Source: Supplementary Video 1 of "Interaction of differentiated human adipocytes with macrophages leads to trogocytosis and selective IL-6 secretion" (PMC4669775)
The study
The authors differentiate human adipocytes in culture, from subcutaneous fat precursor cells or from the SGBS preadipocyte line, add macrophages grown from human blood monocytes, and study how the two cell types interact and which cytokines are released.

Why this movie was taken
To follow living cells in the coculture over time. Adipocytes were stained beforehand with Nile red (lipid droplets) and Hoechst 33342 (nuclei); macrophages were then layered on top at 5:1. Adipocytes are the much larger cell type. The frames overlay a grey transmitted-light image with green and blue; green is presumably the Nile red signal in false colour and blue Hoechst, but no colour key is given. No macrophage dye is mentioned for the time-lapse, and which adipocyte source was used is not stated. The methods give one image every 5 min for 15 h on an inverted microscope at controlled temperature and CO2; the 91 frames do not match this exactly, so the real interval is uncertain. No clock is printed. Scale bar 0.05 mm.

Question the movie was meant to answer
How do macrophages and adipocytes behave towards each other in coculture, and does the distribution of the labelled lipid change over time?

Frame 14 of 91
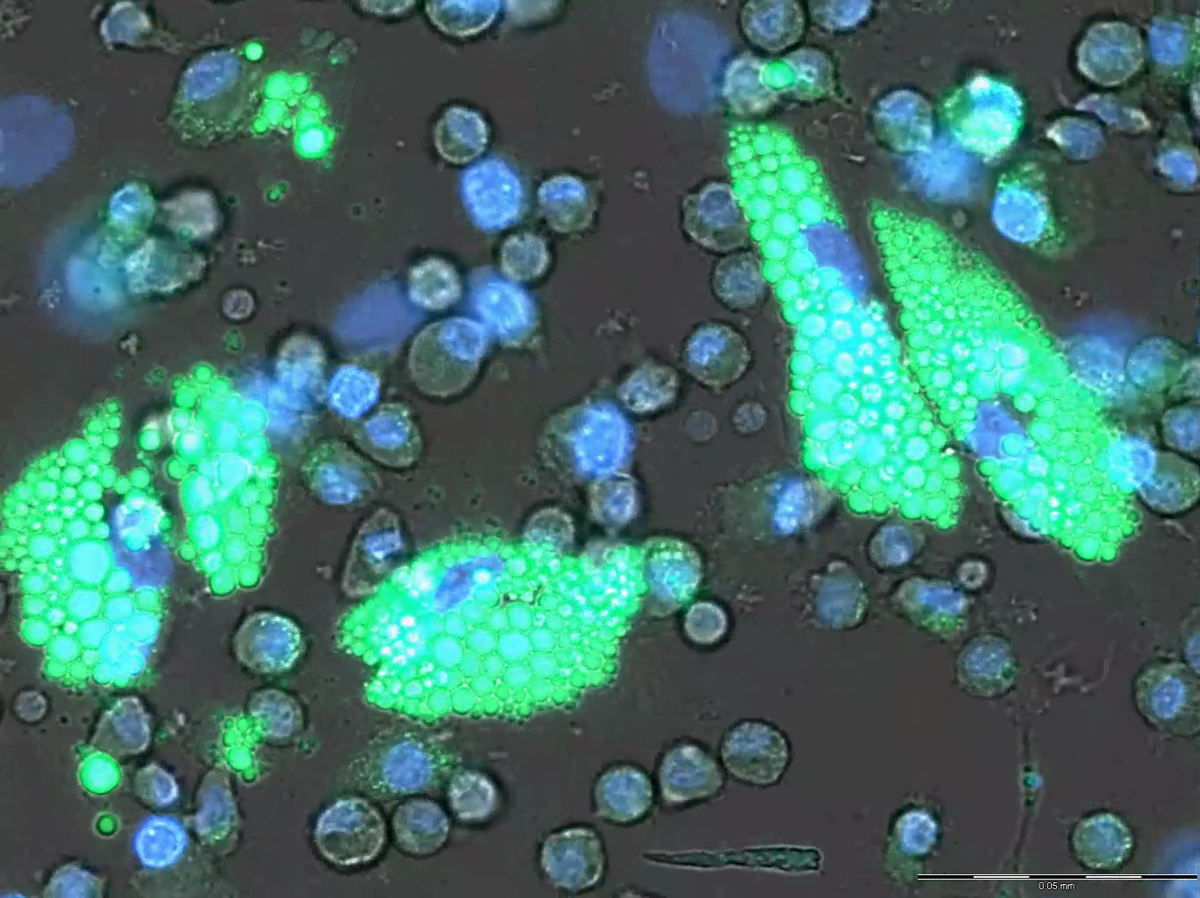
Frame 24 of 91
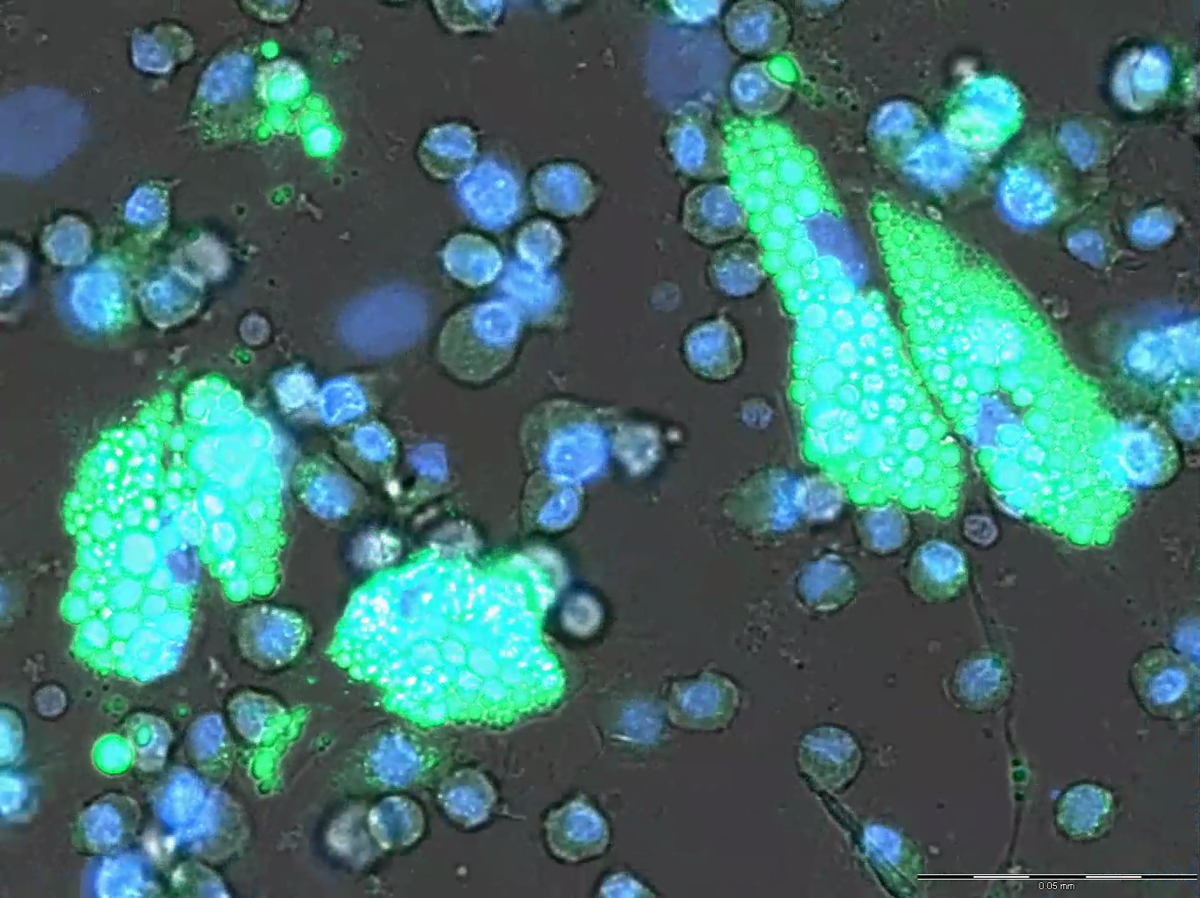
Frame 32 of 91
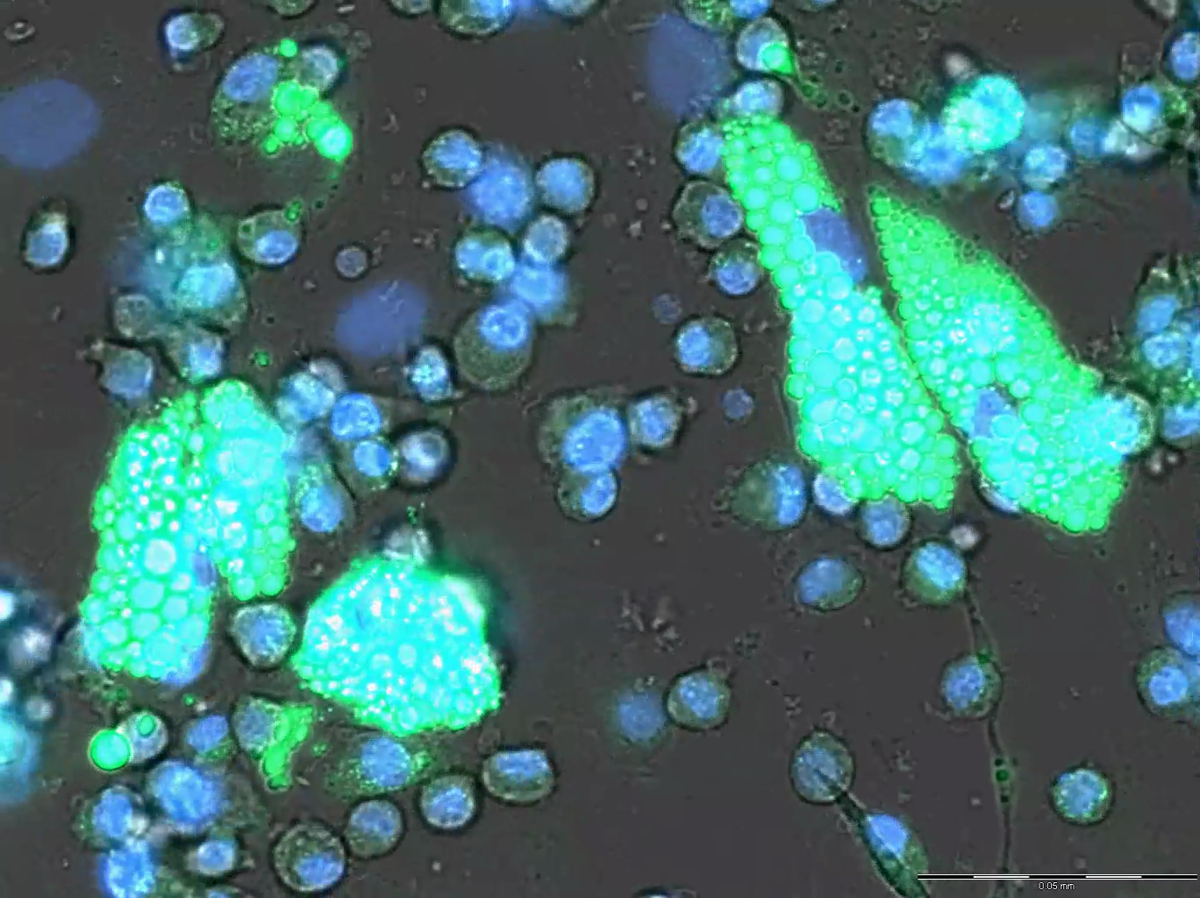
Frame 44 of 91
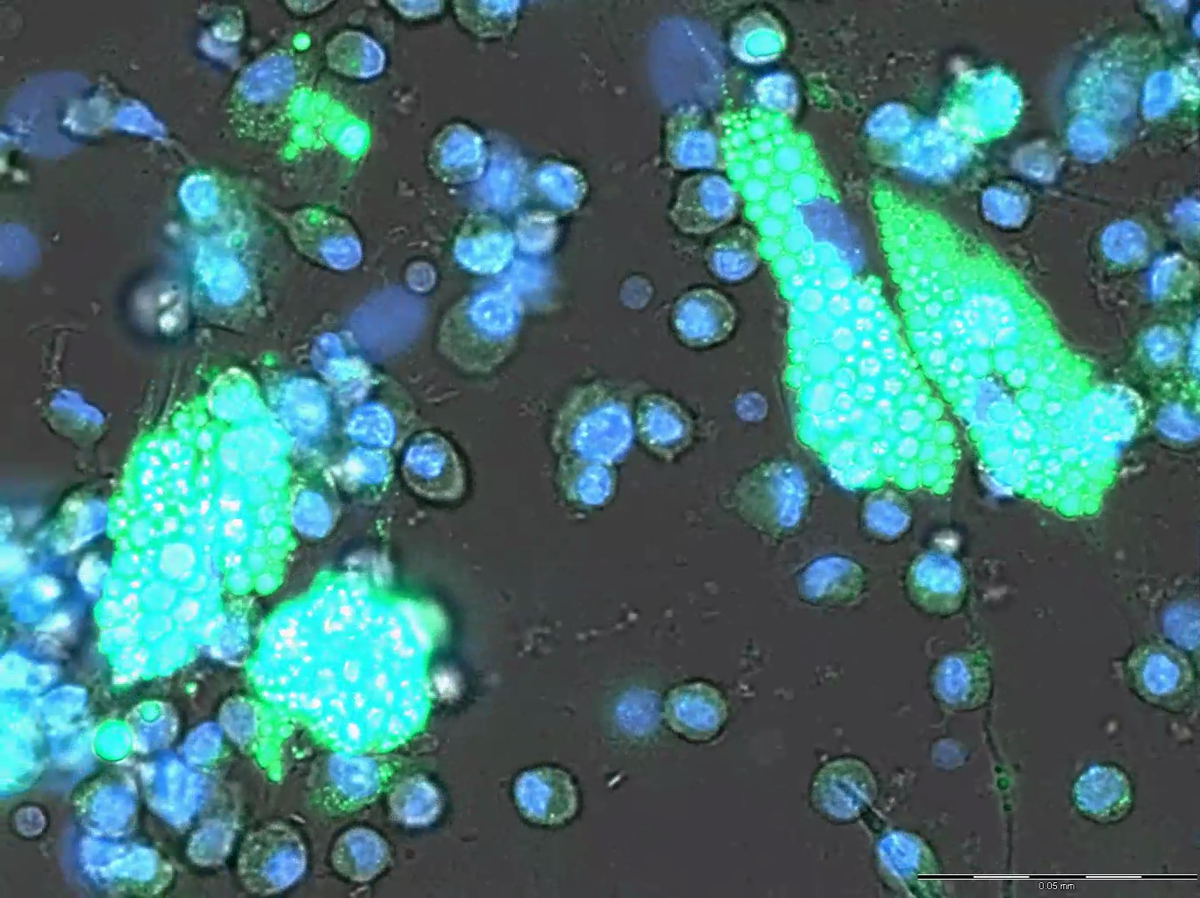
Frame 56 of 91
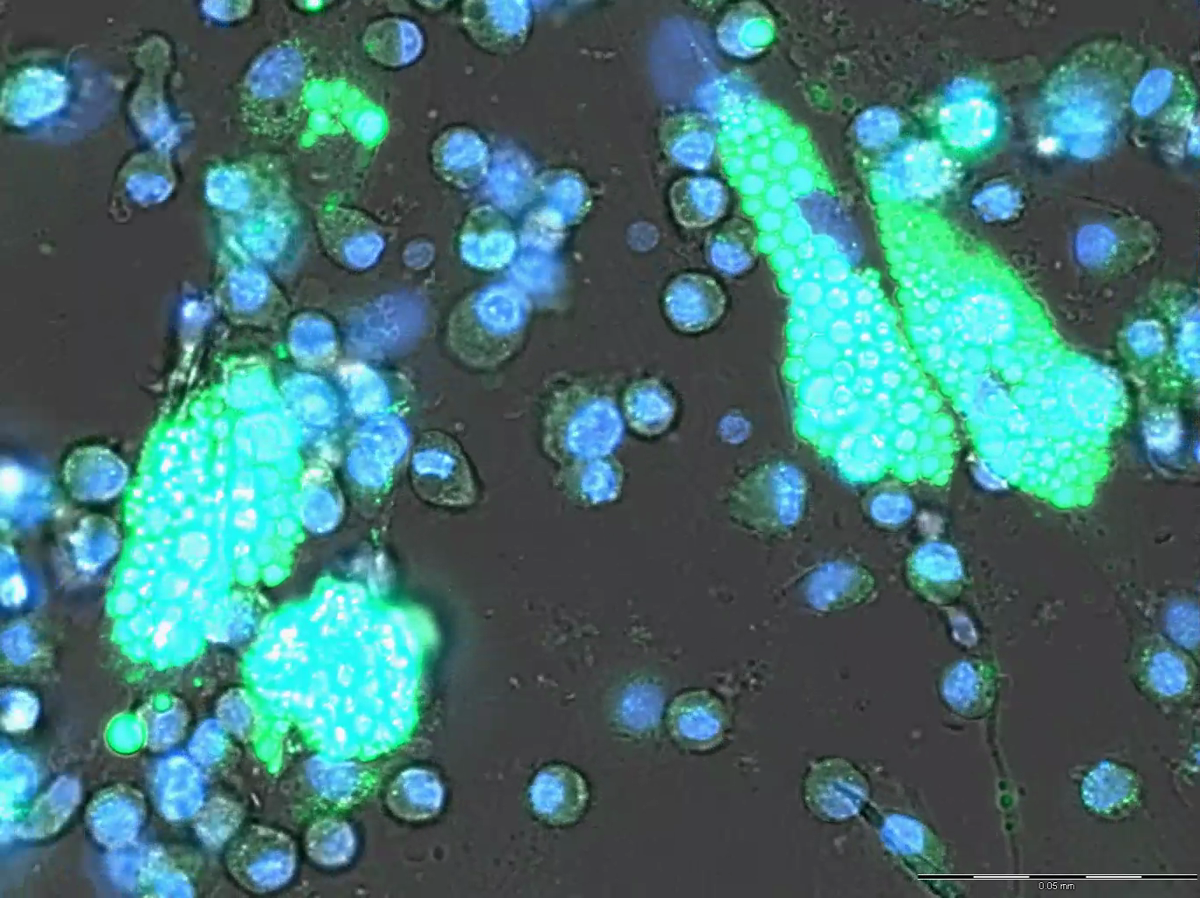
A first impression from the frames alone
Macrophages seem to capture and hold a rigid, needle-like fibre from both ends. Seen: a dark-outlined rod, very roughly 30 µm long, is absent at frame 11 and lies almost horizontal at frames 13-18. By frame 21 an oblique rod lies in the same area with small cells beside it. From about frame 24 to the end one small cell sits at each end or flank of an oblique line, while cells elsewhere move. Known: macrophages meeting objects longer than themselves can show frustrated phagocytosis, which can be pro-inflammatory. Inference: a drifting fibre or debris was caught and shared by two macrophages. If so, it shows a local, stable phagocytic response unrelated to fat and could affect cytokine readings.

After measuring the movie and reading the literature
Two macrophages grab opposite ends of one splinter
One stray splinter about 32 µm long drifts into the culture and is held by two macrophages, one at each end, which move together and end up almost touching; the same behaviour has already been filmed with asbestos fibres.

This is one event: one splinter and one pair of macrophages. It cannot show that anything is engulfed, because the movie has no membrane or actin marker, and it cannot test cytokines or the splinter's material. Within those limits the first reader saw something real.

Macrophages that meet a particle longer than themselves often take it by an end and stall. Here a tapered, ragged splinter about 32 µm long and up to about 3.6 µm wide appears at frame 12 and lies loose until frame 19. It was not there before, so it is neither a scratch nor a cell process. In the next distinct image it lies obliquely, with the same taper and blunt butt, its tip beside one macrophage and its butt against another. The field did not jump. What turned it is unseen.

From frames 20 to 24 the tip and the left macrophage travel together, about 97 and 85 pixels. The right macrophage spreads along the thick end. From frame 26 the tip is inside the left cell's outline and soon overlies its nucleus. Their separation falls from 19.2 µm, holds near 14-15 µm, then drops to 9.6 µm at frame 90. Controls make chance unlikely: the two cells' steps correlate at 0.43, highest of 171 pairs (next 0.26), and they closed most of 25 nearby pairs. So they are mechanically linked. Two-ended uptake is the simplest account, but attachment without engulfment would look much the same.

Some results go against the original wording. The pair is not static: the left cell made the largest net movement of 23 tracks. The approach is not steady, part of it comes in the final step, and the exposed-rod measure is noisy. 'Frustrated' suits the plateau, less the end, when almost no rod remains visible between the cells. An effect on cytokine readings has no support; the paper found IL-1β below detection. No similar object was seen in sampled frames of the other movie.

The paper uses this video only to show macrophages biting adipocytes. Neither the text read nor any of the six figures shows the splinter. The behaviour is published: each end of one long asbestos fibre was taken by a different macrophage for about 10 h, before one pulled it away and the other died (PMC6549298). Silver-wire movies show tip-first uptake that stalls (PMC12998087). What remains new is one case in human cells, with a thick splinter and no visible rupture. It is a clear example of a known behaviour, most likely caused by accidental debris, so it scores low.

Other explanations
Cell process, retraction fibre or scratch: rejected (about 1%). Absent before frame 12, then free with sharp ends, moving and turning.

First rod floated away and a second arrived: unlikely (about 3%). Taper, waist and butt match between 19 and 20, and the ends stay in the same neighbourhood.

Two neighbouring cells that happen to lie beside the rod: unlikely (about 5%). Their step correlation of 0.43 exceeds all 170 other pairs, including 11 near pairs.

Cells attached to the rod surface but not engulfing it: possible (about 20-25%). Coupled movement would look the same; projection cannot decide.

Rod turned by fluid or disturbance rather than by a cell: open (about 40%, for the turn only). No field shift was measured, but flow could move a loose particle alone.

Late approach due to the rod tilting out of plane: possible contributor, untested.

Living filament such as a hypha: unlikely. No elongation in frames 12-19 (masks 150-159 px) and a blunt broken butt; not excluded chemically.

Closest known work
Nearest: PMC6549298 (opened by passages), live imaging of RAW 264.7 macrophages with asbestos. In its Fig. 6 each end of one long fibre was phagocytosed by a different macrophage, each internalised its end for about 10 h, then one pulled the fibre out and the other ruptured and died. Same: two cells, two ends, hours of shared hold. Differs: mouse line and asbestos there; human monocyte-derived macrophages and a roughly 3.6 µm thick splinter here, with the cells coming together and no visible rupture by frame 90. What is left as new is only that one outcome.

PMC12998087 (opened): NR8383 cells and silver nanowires. A macrophage takes the tip and uptake stalls once the wire spans the cell; two macrophages fail to take up more rigid rods. Same: tip-first contact then plateau. Differs: far thinner wires, rat cells.

PMC3724483 (passage search only): long nanowires and frustrated phagocytosis; no two-cell passage found.

PMC1459188 (title and abstract opening only): glass fibres and alveolar macrophages; mentions possible incomplete phagocytosis of fibres ≥17 µm.

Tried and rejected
Automated mask for full rod length: misses the tip and breaks at the waist, so length was read by eye. Radial dark-run measure of exposed rod: noisy before frame 30. The claim that the pair stays put while others move: rejected for the left cell. Chance approach of neighbouring cells: tested against 24 other pairs and, for movement, 170 others. Nuclear indentation or piercing by the tip: not separable from projection overlap. Green and blue excess over red in the rod (about 47/70/65 against background 62/62/62): could be autofluorescence or dye, does not identify it. Searches on filamentous bacteria and hyphae gave no closer match.

